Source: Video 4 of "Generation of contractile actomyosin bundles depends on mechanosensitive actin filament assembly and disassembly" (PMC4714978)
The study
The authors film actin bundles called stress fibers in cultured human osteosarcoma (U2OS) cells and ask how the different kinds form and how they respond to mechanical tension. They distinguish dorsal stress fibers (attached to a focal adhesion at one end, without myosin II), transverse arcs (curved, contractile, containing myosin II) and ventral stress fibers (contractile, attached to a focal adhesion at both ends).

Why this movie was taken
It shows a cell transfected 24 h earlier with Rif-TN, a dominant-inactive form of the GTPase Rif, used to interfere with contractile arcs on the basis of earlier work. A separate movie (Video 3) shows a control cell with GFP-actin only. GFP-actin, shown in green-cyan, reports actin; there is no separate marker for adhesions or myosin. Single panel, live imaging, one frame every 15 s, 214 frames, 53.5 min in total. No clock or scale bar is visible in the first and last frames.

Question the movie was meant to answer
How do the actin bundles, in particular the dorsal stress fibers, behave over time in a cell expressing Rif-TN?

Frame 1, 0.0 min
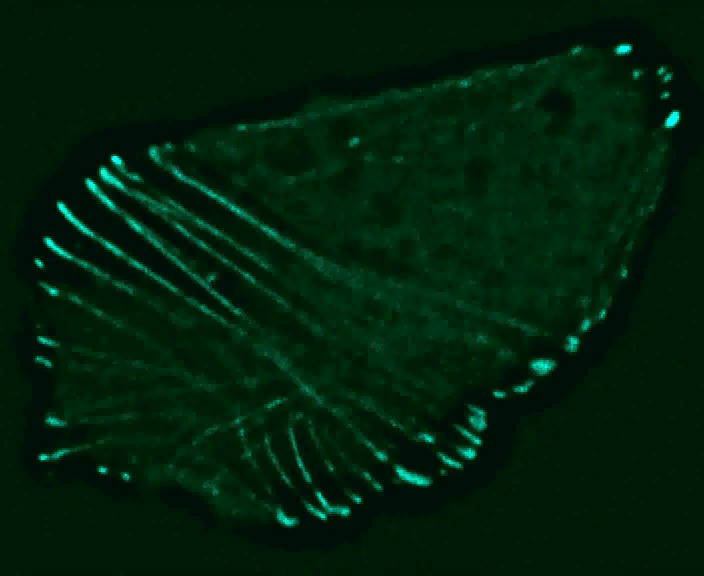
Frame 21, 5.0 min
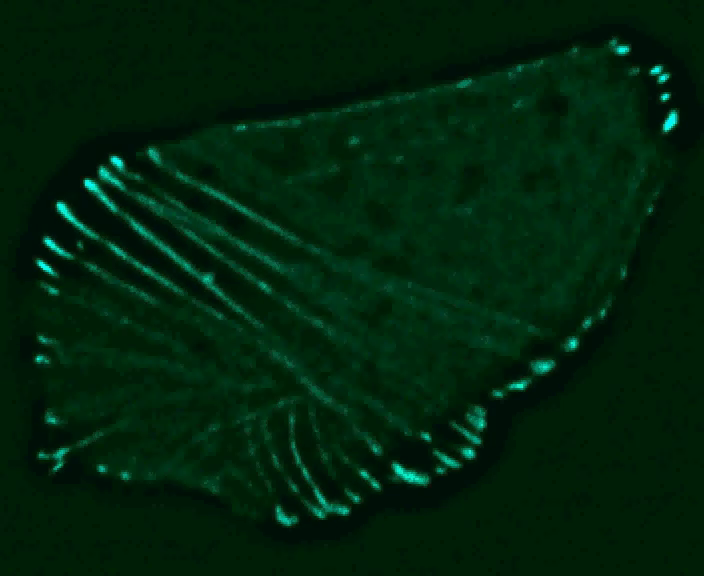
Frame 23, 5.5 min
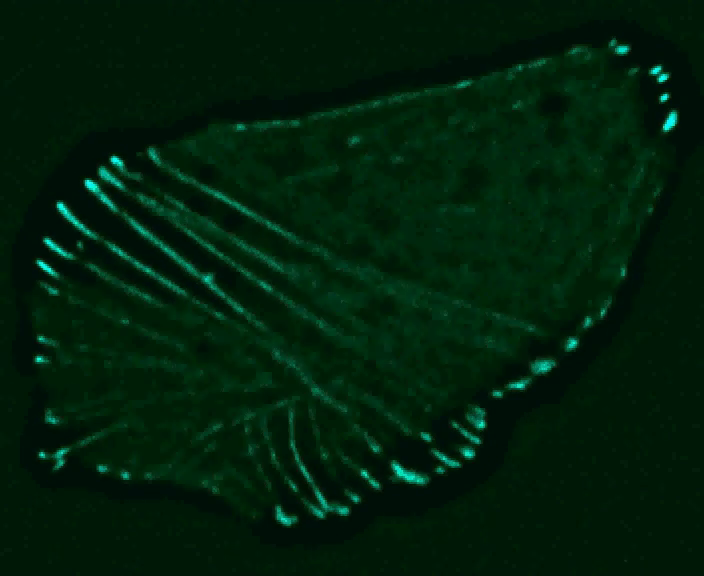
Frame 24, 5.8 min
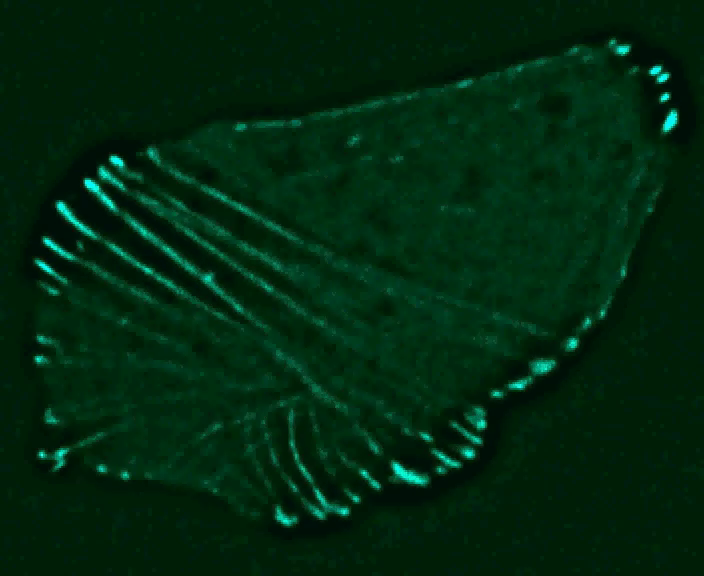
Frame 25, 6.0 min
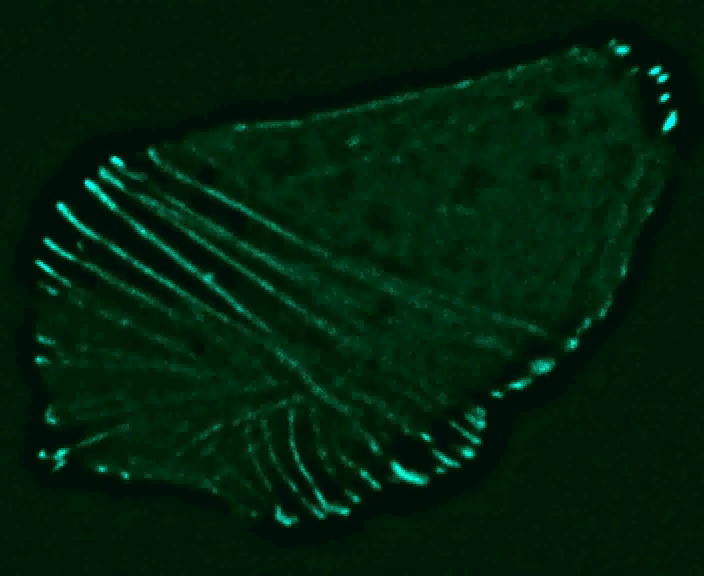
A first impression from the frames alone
A fiber seems to be captured by a fixed actin knot and later swings off it. Seen: at the start the knot sits just beside the shaft. By 9–10 min the shaft runs through it and stays so for tens of minutes. From about 48.7 min the outer part of the shaft appears steeper than the line from anchor to knot and heads toward the neighbouring fiber, leaving the fading knot aside. Inference: the knot may be a substrate-linked pin that captures and later releases a dorsal fiber, which would split the fiber mechanically into two spans. Release coincides with fading of the knot and of the outer shaft. The late shaft is dim and close to its neighbour, so its path is less certain than the early capture.

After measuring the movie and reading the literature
Sweeping actin fiber meets a fixed dot, bends
In one Rif-TN cell (one event) a long actin bundle drifts sideways onto a nearly fixed actin dot and some 17 minutes later bends close to it; whether the dot really holds the bundle is untested, and at the end the bundle thins between its anchor and the dot rather than its outer part swinging off.

This is one event in one cell. The tests that would decide it - an adhesion marker, height, recoil after cutting - cannot be run on a single actin channel.

Dorsal stress fibers in this Rif-TN cell fan inwards from peripheral anchors and drift sideways. One of them approaches a small actin knot in the cell interior. The approach is real: at first knot and shaft are separate ridges 8-9 px apart, and over ten minutes the shaft closes the gap while the knot stays put. The knot is not cargo on the shaft: early on, anchor-side texture flows inwards at about 0.6-1.7 px/min, while the knot hardly moves.

Does it hold the fiber? Against: just after contact it does not act as a pivot. In 0 of 21 intervals from 10 to 21 minutes does the outer span turn about a point near the knot, and the shaft stays straight. Neighbours drift the same way, so overlap in projection is a serious rival.

For: later a bend appears, reaching 5.6 degrees at 36 minutes. At 27-35.5 minutes a freely placed hinge falls at or near the knot in 29 of 34 frames with the knot itself masked, and in 21% of frames in the upper neighbour. The pivot of the outer span is near the knot in 51 of 90 intervals between 20 and 38 minutes. This is suggestive only: frames and intervals overlap, the poorly tracked lower neighbour also fits a hinge at a similar distance, and after 35.5 minutes the fitted hinge moves towards the anchor.

The ending differs from the first description. The steep late piece is the stub at the peripheral anchor, which swings mainly between 42.5 and 45 minutes. The shaft frays between stub and knot; the middle fragment still leads to the knot at 53 minutes and faint outer ridges continue its course. Loss on the anchor side is seen; its cause is untested. The paper describes loss of non-contractile dorsal fibers in other cells.

Best reading, about even odds: a fixed actin body became a weak mid-shaft link after a delay. Nearest known are stationary internal adhesions on Drosophila stress fibers and small ventral adhesions in U2OS. What would be new is a sideways encounter with a pre-existing body. The source reports occasional bending or fusion of these fibers, and its Rif-TN figure shows no such event. No equivalent was seen in 3 other movies, where candidate dots were not followed individually.

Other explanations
1) Chance overlap in projection, about 35%. For: neighbours drift the same way in the first 10 min; no pivot at the knot just after contact; one channel. Against: long co-position and a later bend near the dot.
2) Dot is a crossing or branch point with another thin bundle, about 8%. For: side-on shape at frame 1. Against: no second bundle seen leaving it.
3) The bend reflects fading and rearrangement after about 25 min, not the knot, about 7%. For: the upper neighbour loses its anchor-side part and its texture runs towards the anchor after about 15-20 min; lower neighbour also fits a hinge at 27-35 min; shaft hinge moves to d=107 after 35.5 min. Against: the upper neighbour does not hinge at this distance.
4) Late steep piece is a different fiber: not favoured; the d60 and d76 kymographs show the same stub moving gradually.

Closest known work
Nearest: PMC8610420 (opened in passages): Drosophila follicle-cell stress fibers with many internal adhesions that stay fixed on the substrate and are added at the front. Same: fixed adhesions along a bundle. Left as new here, if real: a pre-existing body met sideways by a drifting fiber.
PMC7877910 (opened in passages): cortical stress fibers in U2OS and MEF cells with small adhesions at both ends, arising de novo in the ventral cortex. Same: small ventral adhesions in U2OS. Differs: no mid-shaft contact in the passages read.
PMC3312244 (opened in passages): review, dorsal fiber growth from adhesions; no mid-shaft capture in passages read.
PMC5708734 (listing only): cortical actin clusters.
PMC4714978 (source): bending and fusion of long dorsal fibers.

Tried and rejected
Chosen-interval pivots (151 px at 21-34 min, 169 at 21-31) were replaced by all intervals, which weakened the claim. Neighbours are imperfect controls: the upper merges and loses its anchor-side part; the lower cannot be followed far. Texture flow in many later windows is too weakly correlated to use. Hinge fits before 8 min are corrupted by tracking past the shaft tip. The knot tracker jumps to the shaft near 1 min (s=5.9), so ridge peaks were used. Knot brightening (about 131 to 248) is confounded with overlap and not used. Searches: checks (last one off target).

